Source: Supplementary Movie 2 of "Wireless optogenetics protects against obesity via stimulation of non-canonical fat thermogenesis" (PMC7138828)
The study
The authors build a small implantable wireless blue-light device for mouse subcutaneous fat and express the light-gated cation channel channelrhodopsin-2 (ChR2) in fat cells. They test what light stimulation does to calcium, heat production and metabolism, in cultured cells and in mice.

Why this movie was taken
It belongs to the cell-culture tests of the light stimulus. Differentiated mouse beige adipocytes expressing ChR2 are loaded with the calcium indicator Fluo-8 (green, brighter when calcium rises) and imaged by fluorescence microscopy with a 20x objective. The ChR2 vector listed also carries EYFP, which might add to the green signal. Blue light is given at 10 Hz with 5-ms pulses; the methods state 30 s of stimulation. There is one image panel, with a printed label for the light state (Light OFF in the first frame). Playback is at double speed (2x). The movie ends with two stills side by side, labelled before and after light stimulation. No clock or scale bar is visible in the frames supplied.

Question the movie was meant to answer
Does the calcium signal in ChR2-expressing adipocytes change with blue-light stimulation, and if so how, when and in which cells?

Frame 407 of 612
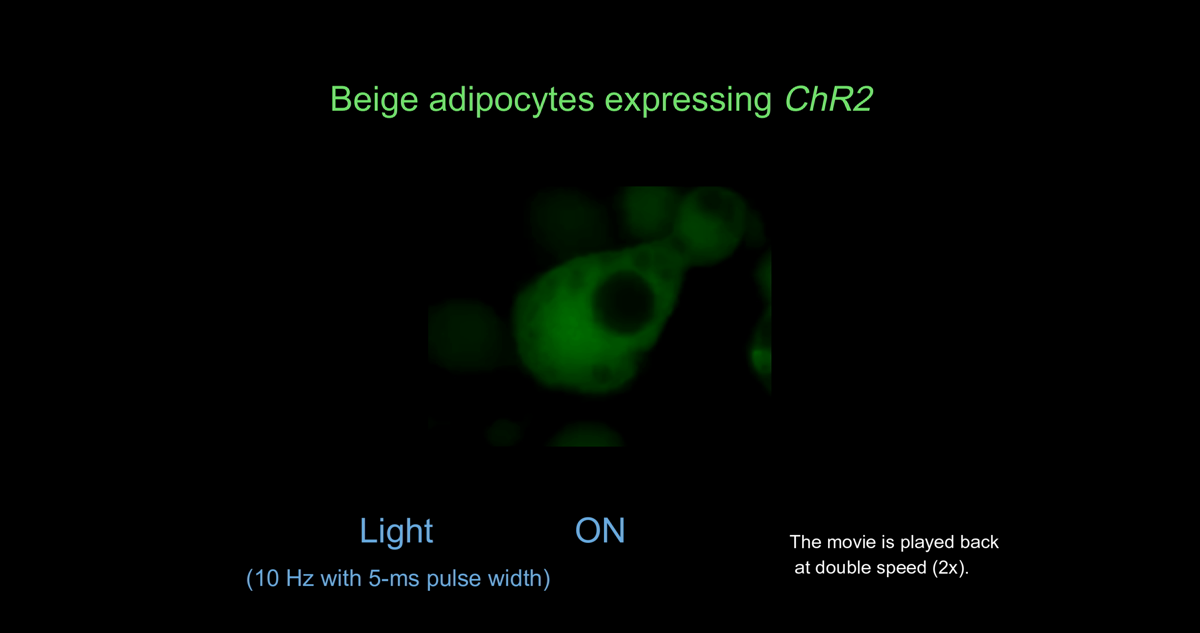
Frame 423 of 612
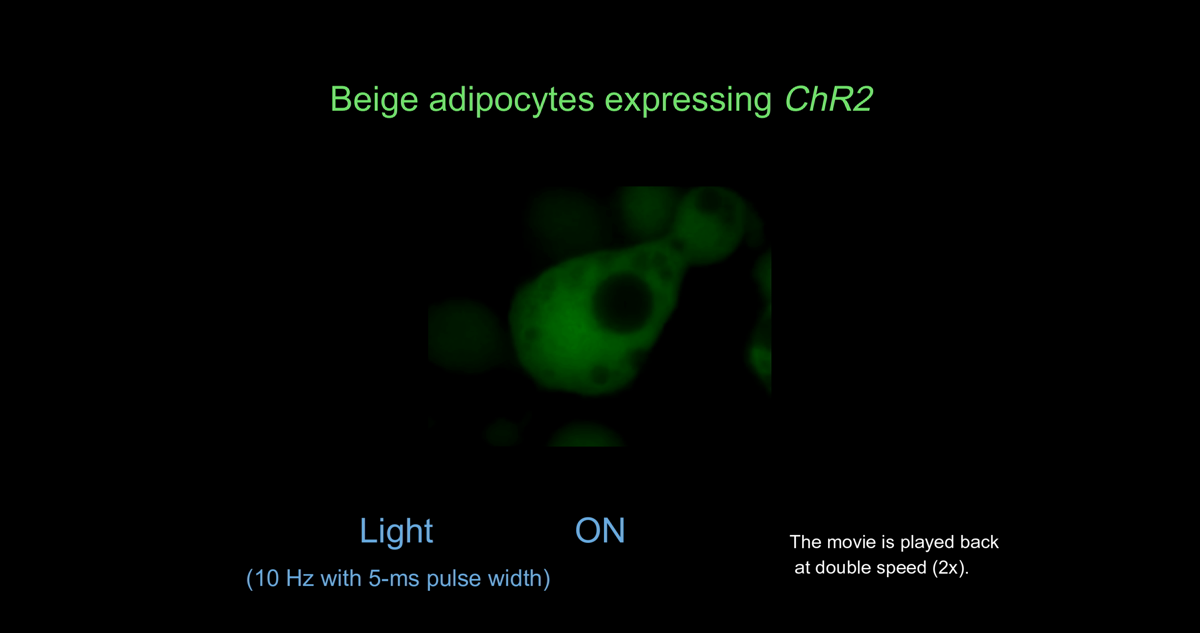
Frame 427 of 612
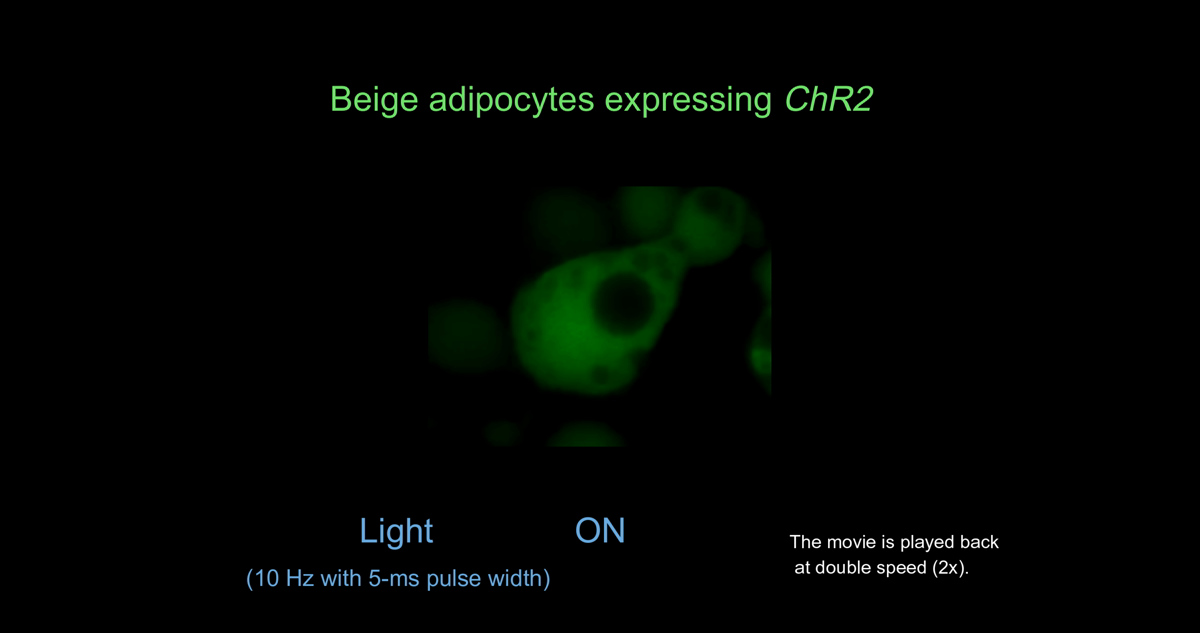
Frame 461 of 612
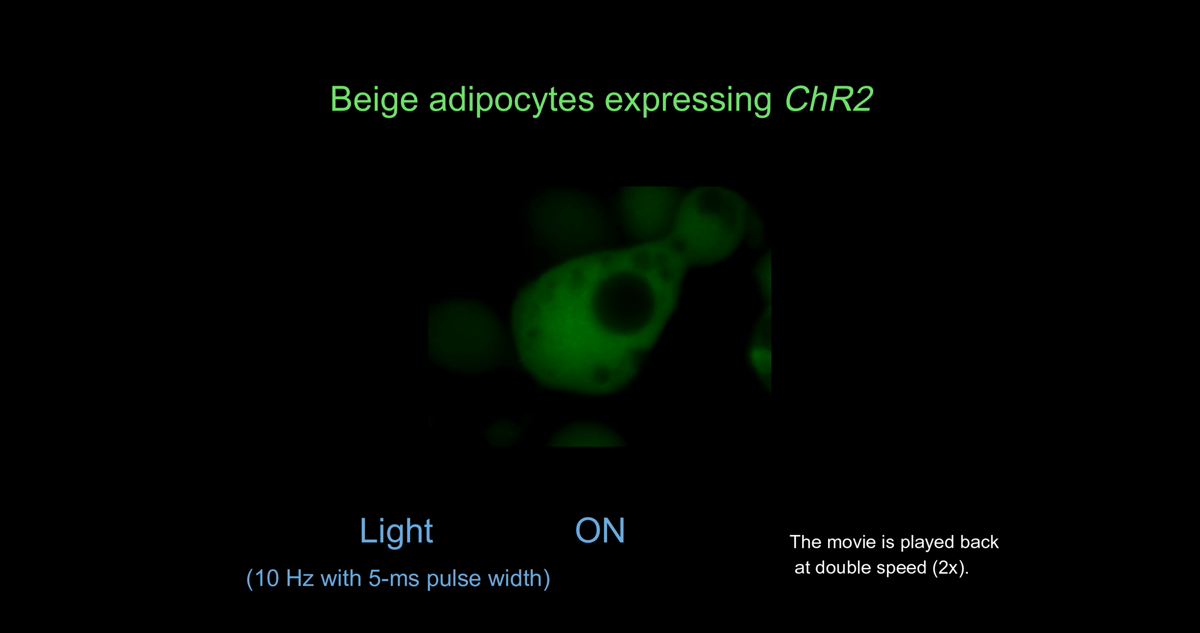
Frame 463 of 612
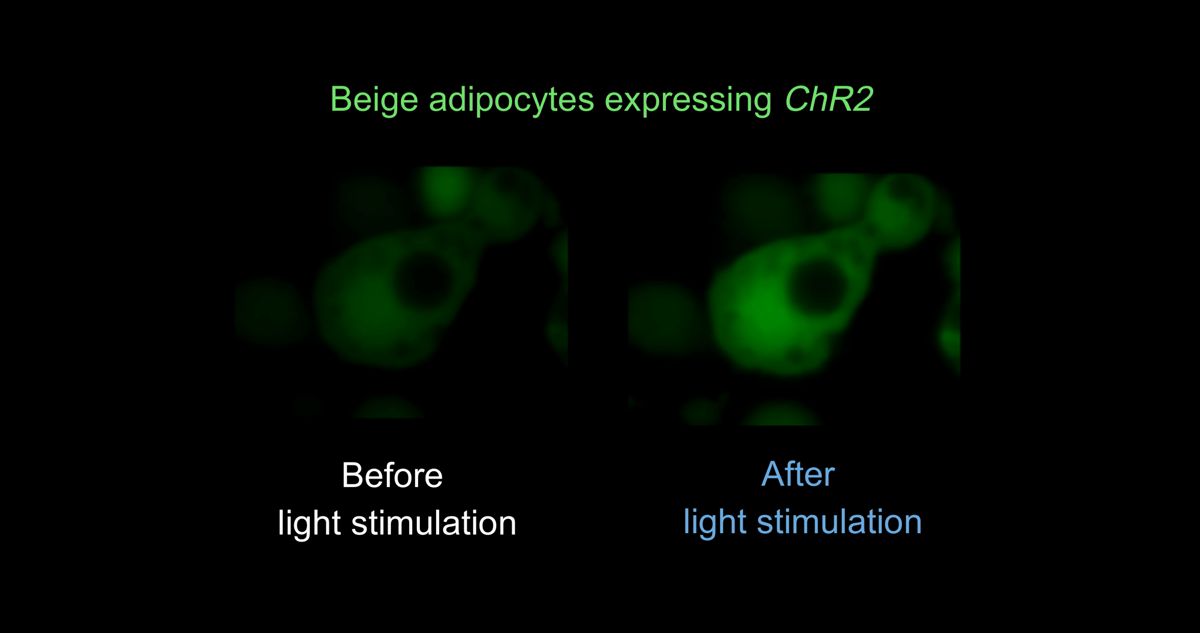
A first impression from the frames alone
The closing comparison uses an after image that matches a flash during light ON, so it mixes flash and drift. Seen: the after still has the raised brightness of flash frames, not the between-flash level of frames 436 to 461. The notes match it to a frame near 353, when the label is still ON. The before still looks like the movie's start or dimmer. Inference: the apparent doubling combines the slow climb that began before stimulation with a brief flash, and possibly different display scaling. Earlier notes estimate that removing the flash leaves about two thirds in the central cell and one half in its neighbour.

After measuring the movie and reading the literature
"After light" picture is a flash frame
The closing picture labelled "after light stimulation" matches a frame taken while the light was still on and flashing, so in the main cell about 43% of the apparent brightness gain is a brief flash and about a quarter was gained before the light came on.

The movie closes with a fat cell "before" and "after" light, the second about twice as bright. That pair misleads. What cannot be tested here is why: no raw stack, light-only exposure or vector-control movie is supplied.

What is seen. The after still matches one of 231 kept frames, number 353, without rescaling (correlation 1.000, gain 0.99). That frame is labelled ON and is a flash, 1.37 times its neighbours. Flashes occur in 16 of 168 kept ON frames and 0 of 63 OFF frames, the last at 449; no kept frame is labelled post-light.

The flashes do not behave like calcium. In 16 of 16 the next kept frames are back at baseline, and one gain plus one offset predicts all eight regions, whether rising or falling. The mean error per region is within 0.7%, except a right-edge region that misses by up to 5.6%. The inferred cause is stimulus light adding excitation when a pulse meets an exposure, an artefact measured and subtracted in PMC6466639.

The before still is dimmer than frame 1, best explained by an earlier frame plus perhaps 5% dimming, a suggestive two-parameter fit. Scaling is a small part at most.

In the central cell the 2.21-fold printed rise divides into 26% before onset, 31% during ON and 43% flash; without the flash it is 1.69, and 1.29 from onset. The neighbour goes from 1.99 to 1.52 to 1.05. A top cell falls even with the flash added.

What the movie cannot settle is whether light changed calcium. The central cell shows no slope change at onset, but the correction depends on the baseline: 64.6 observed, 65.5 from a straight line, 71.3 from a curved one. Two-line fits gave steeper slopes in four of eight regions, yet none stood out against 85 false onsets. I therefore claim neither a response nor its absence.

The paper's claim rests on population traces, not this picture. Those reach about 0.3 in Fig. 1h with falling controls, and stay raised after light, which flashes cannot explain. Isolated jumps confined to ON in Fig. 1d and in Serca2 KD cells in Fig. 2d suggest pulse-contaminated frames in some plots; downward jumps in Fig. 2d may come from dividing by a flashing control, which is inference. Fig. 1h also shows the ChR2 mean rising before onset. Imaging light at 470/40 nm could do this, but so could buffer calcium.

Verdict: observation confirmed, interpretation supported with scaling minor. It is a known kind of imaging artefact in an illustrative still, not new biology.

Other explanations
1. The after still is a true post-light frame not shown in the movie. For: the caption. Against: it equals f353 in grey level and region pattern; between-flash frames near it need gain 1.27-1.29 and fit worse. About 3%.
2. Different display scaling of the stills. For: the before still is dimmer than frame 1, and the joint fit keeps gain 0.95. Against: the after still needs 0.99; dimming frame 1 alone leaves -6 to +8%. Minor contribution about 45%; main cause under 3%.
3. Flashes are fast calcium transients. Against: 16 of 16 at one gain and offset across 8 regions, gone by the next kept frame. About 3%.
4. Cause of the pre-light climb, untested: imaging light (470/40 nm) opening ChR2, about 35%; calcium loading after the change from calcium-free to 1 mM CaCl2 buffer, or spontaneous change, about 45%; focus or lamp drift, about 20%. Seen: 7 of 8 regions climb before the light and 1 falls, which argues against a common lamp change.

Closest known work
PMC6466639 (opened) is nearest: it names both crosstalk forms (imaging light driving the opsin; stimulation light making imaging artefacts), measures the artefact with blue-only trials and subtracts it, and notes a pulse can span two adjacent frames. Same: blue pulses appear as extra counts during light ON. Differs: red dye, neurons, artefacts small compared with the calcium transients. Left as new: only that this particular "after" picture is such a frame.
PMC10635576 (opened at matching passages): review of the source study; those passages do not raise it.
PMC5476805 (abstract only): says fluorescence excitation can stimulate the optogenetic probe.
PMC7138828 (source, opened): does not mention it. One search for a reanalysis returned none.

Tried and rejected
My earlier statement that peripheral regions steepen right at onset is withdrawn: 85 placebo onsets gave ranks of 6 to 68, so nothing exceptional. My use of the straight OFF line as proof of no light effect is also withdrawn: a curved line fits the OFF data at least as well in several regions and predicts very different levels. Scaling as the main cause: rejected. A rolling-shutter band behind the partial flash: gain 1.33-1.38 across most rows of f353, 1.44-1.50 in the dim bottom rows. Real-time durations were not computed, as no frame rate was given. Dark background is clipped to zero, so ratios are display ratios, not true F/F0.

